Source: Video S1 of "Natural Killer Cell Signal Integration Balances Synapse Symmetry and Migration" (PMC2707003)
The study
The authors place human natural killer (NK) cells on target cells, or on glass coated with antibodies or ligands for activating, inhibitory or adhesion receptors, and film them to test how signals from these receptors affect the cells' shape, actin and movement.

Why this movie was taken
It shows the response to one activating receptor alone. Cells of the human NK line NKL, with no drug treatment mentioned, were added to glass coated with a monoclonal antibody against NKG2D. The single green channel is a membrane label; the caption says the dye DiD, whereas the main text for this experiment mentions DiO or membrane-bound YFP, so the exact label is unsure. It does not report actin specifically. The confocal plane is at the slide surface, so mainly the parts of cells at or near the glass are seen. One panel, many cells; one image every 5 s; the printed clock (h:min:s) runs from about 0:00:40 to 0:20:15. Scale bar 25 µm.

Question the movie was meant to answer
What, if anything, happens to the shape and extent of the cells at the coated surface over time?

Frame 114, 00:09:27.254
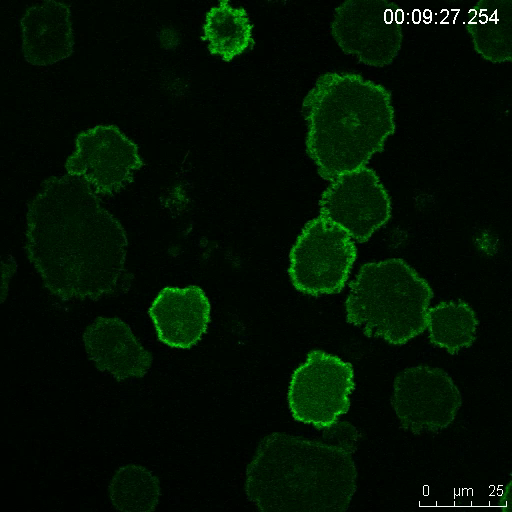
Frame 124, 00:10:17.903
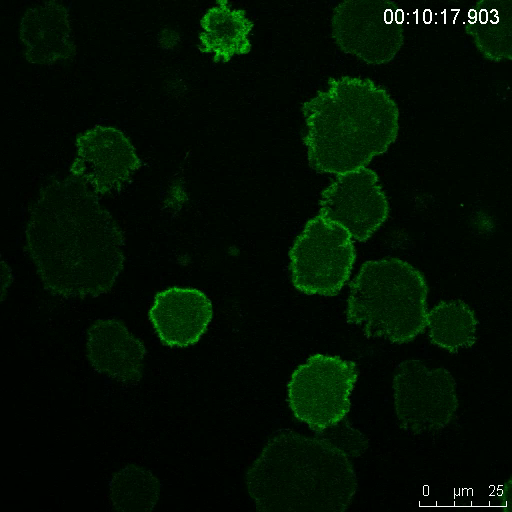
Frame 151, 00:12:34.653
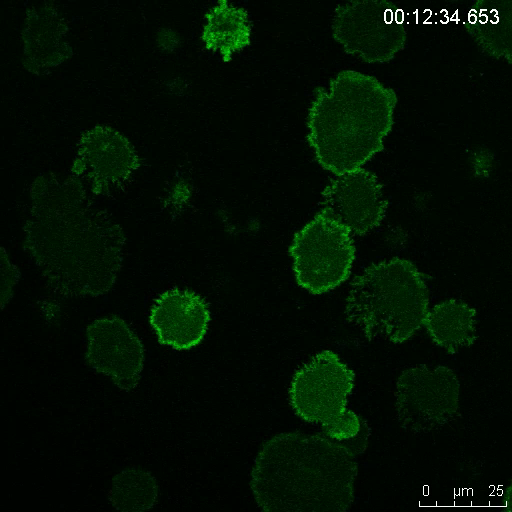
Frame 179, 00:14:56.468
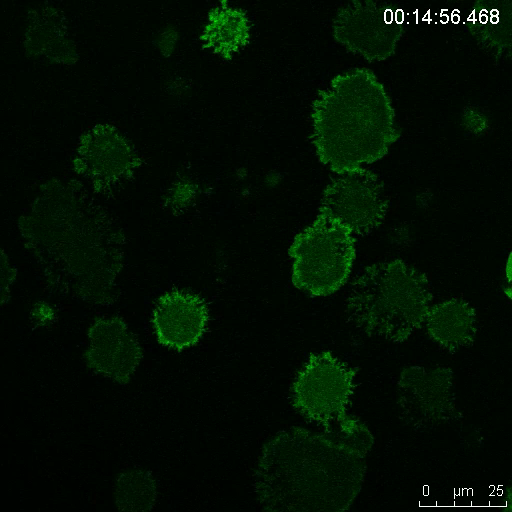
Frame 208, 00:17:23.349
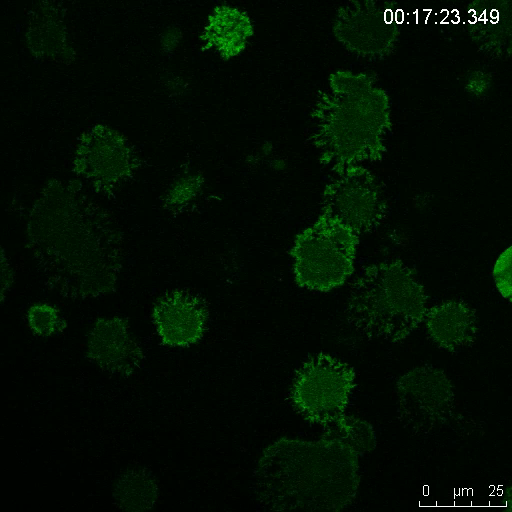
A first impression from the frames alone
Withdrawal is one-sided in each cell, shifting the filled core off centre, with the side differing between cells. Seen: fraying begins on one flank. The uppermost spreader loses its left side, the cell below the bright one its lower left, the large left-hand cell its right flank and the last spreader its upper rim, while the opposite margin stays smoother. Directions differ, so flow or stage tilt is unlikely to explain all of them. Inference: an initially symmetric contact spontaneously breaks symmetry, possibly an aborted step toward migration in cells whose edges are pinned by antibody.

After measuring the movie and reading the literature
Some spread killer cells let go one side first
After spreading evenly on antibody-coated glass, 4 of 11 fully visible natural killer cells withdrew mainly from one side and left strands there, while others let go all round or from two sides, so one-sided withdrawal happens but is not the rule.

Natural killer cells dropped on anti-NKG2D glass spread into even, filled contacts and later withdraw, leaving a fringe of strands. The first reader said each cell withdraws from one side, with the side differing. This holds for a minority.

Before withdrawal every core was centred within 0.01 radius. At the end 4 of 11 whole cells had cores displaced 0.17-0.25 radius (1.7-2.8 µm), 3 about 0.09, and 4 hardly at all; two border-cut cells were also strongly displaced. The uppermost spreader, the cell below the bright one and the last spreader fray where stated. The large left-hand cell instead loses two opposite flanks. Drift is at most about a pixel, core brightness is steady, and strong-cell directions survive six segmentation settings. Directions were neither significantly aligned nor, with so few cells, shown to be random.

Two tests bear on cause. First, does detachment travel from a start point? Neighbouring rim sectors do detach together in 10 of 10 cells, but the delay with distance exceeds a permuted rim in only 5 of 14 cells and a smooth random rim in none. A travelling peel is therefore not shown. Second, does the opposite edge advance? Before overall withdrawal, new edge area was greater on the side that later stays in 3 of 4 strong cells, for example 8.9 against 1.8 µm² per step in the cell below the bright one. The fourth went slightly the other way. Dim sheets appear there and collapse, leaving almost no lasting advance.

I therefore favour uneven persistence of edge protrusion: contact is lost where the edge stops pushing and kept where it continues. Order is unresolved, because a frayed flank can hardly protrude. Passive peeling and a genuine aborted migration step remain open; the latter gains some support from the sheets but cells did not move. Actin, myosin and polarity are unlabelled, so mechanism is inferred. First landing site and interior bright spot did not predict the side.

Video S8, with NKG2D ligand plus ICAM-1, shows the same in one measured cell, whose top withdraws while its bottom stays, and a second by eye. Video S2 cannot test it.

The paper reports contraction and its rate, but measures symmetry around full spreading; its one rim map stops at ten minutes. None of its figures shows this sidedness. The nearest work is loss of T-cell synapse symmetry between 5 and 20 minutes with integrin ligand, followed by motility. What remains is modest: some NK contacts withdraw one side first, in place.

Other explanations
1. Passive local peeling from weak rim sites, driven by tension (about 25%). For: contiguous onset (10 of 10); 1-4 start sites per cell; two-sided and all-round cells. Against: moving front not distinguished from smooth random loss (0 of 14); does not predict lamellae on the other side.
2. Aborted migration, the first reader's idea (about 20%). For: transient sheets on the smooth side in 3 of 4 strong cells. My earlier statement that no new lamella was seen was wrong. Against: no lasting advance (0-2.4 µm² in the four strong cells); cell 16 lacks the bias; cells 7, 9, 15 fray without a strong side. The large 'advance' of border cell 19 (42.5 µm²) includes a neighbouring small cell and is not counted. Needs a polarity marker or weaker coating: cannot be run.
3. Cell history or body position (about 4%). First landing: mean cosine -0.36 (nine cells), -0.58 (six), opposite in sign to the test direction. Interior bright spot: 0.11, p 0.33-0.59, with an unreliable spot picker.
4. Neighbour contact (about 3%). Cell 11 frays only toward cell 9; 6 and 13 fray on free flanks; isolated 16 and 18 are one-sided. By eye, no statistic.
5. Flow, tilt, focus or coating gradient (about 3%). Drift <= 1 px, differing directions; a weak up/right lean is not excluded (p 0.17-0.33).

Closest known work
NEAREST: PMC7049817 (passages read). T cells on anti-CD3+ICAM-1 glass have symmetric synapses at 5 min that break symmetry by 20 min as WASP and actomyosin tension fall. Same: even contact, later asymmetric, similar time scale. Differs: T cells; integrin ligand present, and blocking LFA-1 prevented polarisation; cells elongate and move off. Left as new: in NK cells on NKG2D antibody without added integrin ligand, a minority become asymmetric by one-sided withdrawal in place.
PMC5775504 (passages read): T cells alternate synapse and motile kinapse on uniform coating; true crawling.
PMC10165398 (passages read): HeLa partial de-adhesion promotes rounding and leaves retraction fibres; no sidedness in passages read.
PMC2707003: source, passages and all figures.
PMC10715734 (abstract only): B-cell contraction after spreading.
Searches 22-24, 29-31, 36, 37 found no paper on one-sided contraction of NK contacts; search matches titles and abstracts only.

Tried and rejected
Travelling peel front at 0.06-0.10 µm/s: proposed from a check, withdrawn after the surrogate test (0 of 14 above smooth noise; 5 of 14 above permutation). 'No lamella opposite the fray': withdrawn. Common direction: not significant; landing side and bright spot: no support. First-16-frame directions of a check: discarded, false onsets in cells still spreading. p30 block shuffle of a check: not used, sectors are correlated. S8 core before frame 60: merged with a neighbour. Drift and duplicates: excluded.

